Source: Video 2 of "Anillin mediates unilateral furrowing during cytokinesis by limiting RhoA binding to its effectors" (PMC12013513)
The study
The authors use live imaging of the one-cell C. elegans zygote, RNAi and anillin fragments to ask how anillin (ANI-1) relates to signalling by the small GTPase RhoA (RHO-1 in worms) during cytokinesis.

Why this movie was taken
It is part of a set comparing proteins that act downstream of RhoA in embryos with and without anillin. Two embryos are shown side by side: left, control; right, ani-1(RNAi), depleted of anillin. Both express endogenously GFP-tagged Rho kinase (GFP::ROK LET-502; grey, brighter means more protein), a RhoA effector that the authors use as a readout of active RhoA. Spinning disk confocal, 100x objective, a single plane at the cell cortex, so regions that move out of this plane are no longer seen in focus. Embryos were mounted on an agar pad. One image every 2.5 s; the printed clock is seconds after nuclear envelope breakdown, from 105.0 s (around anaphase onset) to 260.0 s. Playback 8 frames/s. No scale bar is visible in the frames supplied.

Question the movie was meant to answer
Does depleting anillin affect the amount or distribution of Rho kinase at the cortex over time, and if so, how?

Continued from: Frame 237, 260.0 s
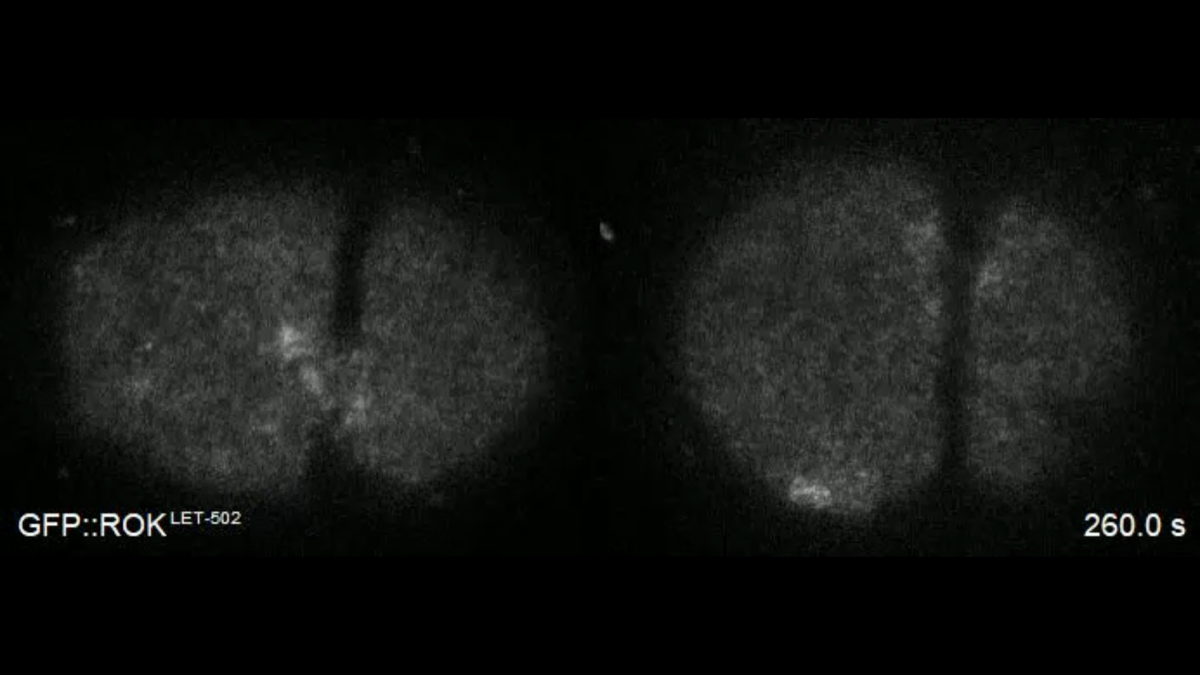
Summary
In the zygote, spindle and aster cues direct ECT-2 to activate RhoA at the equator, where Rho kinase sustains myosin activity and contraction narrows the cortex into a furrow. Here, both zygotes start with dim, mottled kinase (105 s). Kinase then ignites in scattered clusters. The control's clusters line up early (125-137.5 s), shift about 7% of cell length toward the future anterior at 145 s, and close into a brief, nearly continuous band at about 152.5 s as a notch appears. Without anillin, clusters are widely scattered, become a broad equatorial band by about 147.5 s, and narrow only later (170-177.5 s, then 190 s), with a clear notch from about 182.5 s. Off-zone pulses mostly last 10 s or less in both, as expected if active RhoA recruits its own inhibition, probably through a GAP; foci inside the zone can last 20 s or more. Kinase covers more cortex without anillin until a cleft crosses the imaged surface at 255-260 s. Both furrows advance mainly from one flank. The control keeps a kinase-bearing bridge at 260 s.

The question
In this pair, yes: both amount and distribution differ. Kinase-rich cortex covers more of the anillin-depleted cell in every image before 260 s, typically about twofold, from about 1.3-fold near 170 s to fourfold at 140-142.5 s and again near 182.5 s. Peak brightness behaves differently: the control's foci are brighter at 120-132.5 s, the two are similar at about 155-177.5 s, and the anillin-depleted foci are brighter through most of 180-245 s. The zone without anillin is about 2.5 times wider at 150 s, and kinase is scattered at 130-142.5 s. Anillin is therefore not needed to recruit Rho kinase, and probably limits active RhoA or competes for it. Limits remain. There is one embryo per condition, the control goes out of focus at 172.5-180 s, and furrow depths differ. The control in the companion myosin movie also shows scattered clusters and a broad band, so width here is weaker evidence than amount.

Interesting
1. The anillin-depleted furrow starts later but crosses the imaged cortex first. That order is not general: in the companion myosin movie the control crosses first, and in the RHO-1 movie the two are nearly simultaneous. The control ring here may be closing eccentrically with its slower side imaged; anillin knockdown makes closure symmetric in other work (PMC10709429), and the companion end-on myosin movie shows an off-centre control ring and a more central depleted one. Confidence: high for timing here, low to moderate for cause. Test with end-on Rho kinase imaging of many embryos, with and without partial kinase inhibition.

2. Off-zone kinase pulses end within seconds in both zygotes, so inhibition probably works without anillin. In frog and starfish, the GAP RGA-3/4 chases Rho waves (PMC9206115). Confidence: high that pulses end, moderate on mechanism. Test by co-imaging an active-RhoA probe and RGA-3/4, measuring pulse lifetimes, and depleting the GAP.

3. Without anillin, kinase transiently forms strands, loops and arms around foci (172.5-182.5, 195, 222.5 s). These could be actomyosin bundles carrying kinase or moving fronts of RhoA activity. Confidence: low. Test by co-imaging myosin, actin and active RhoA, asking which changes first and whether kinase moves with cortical flow.

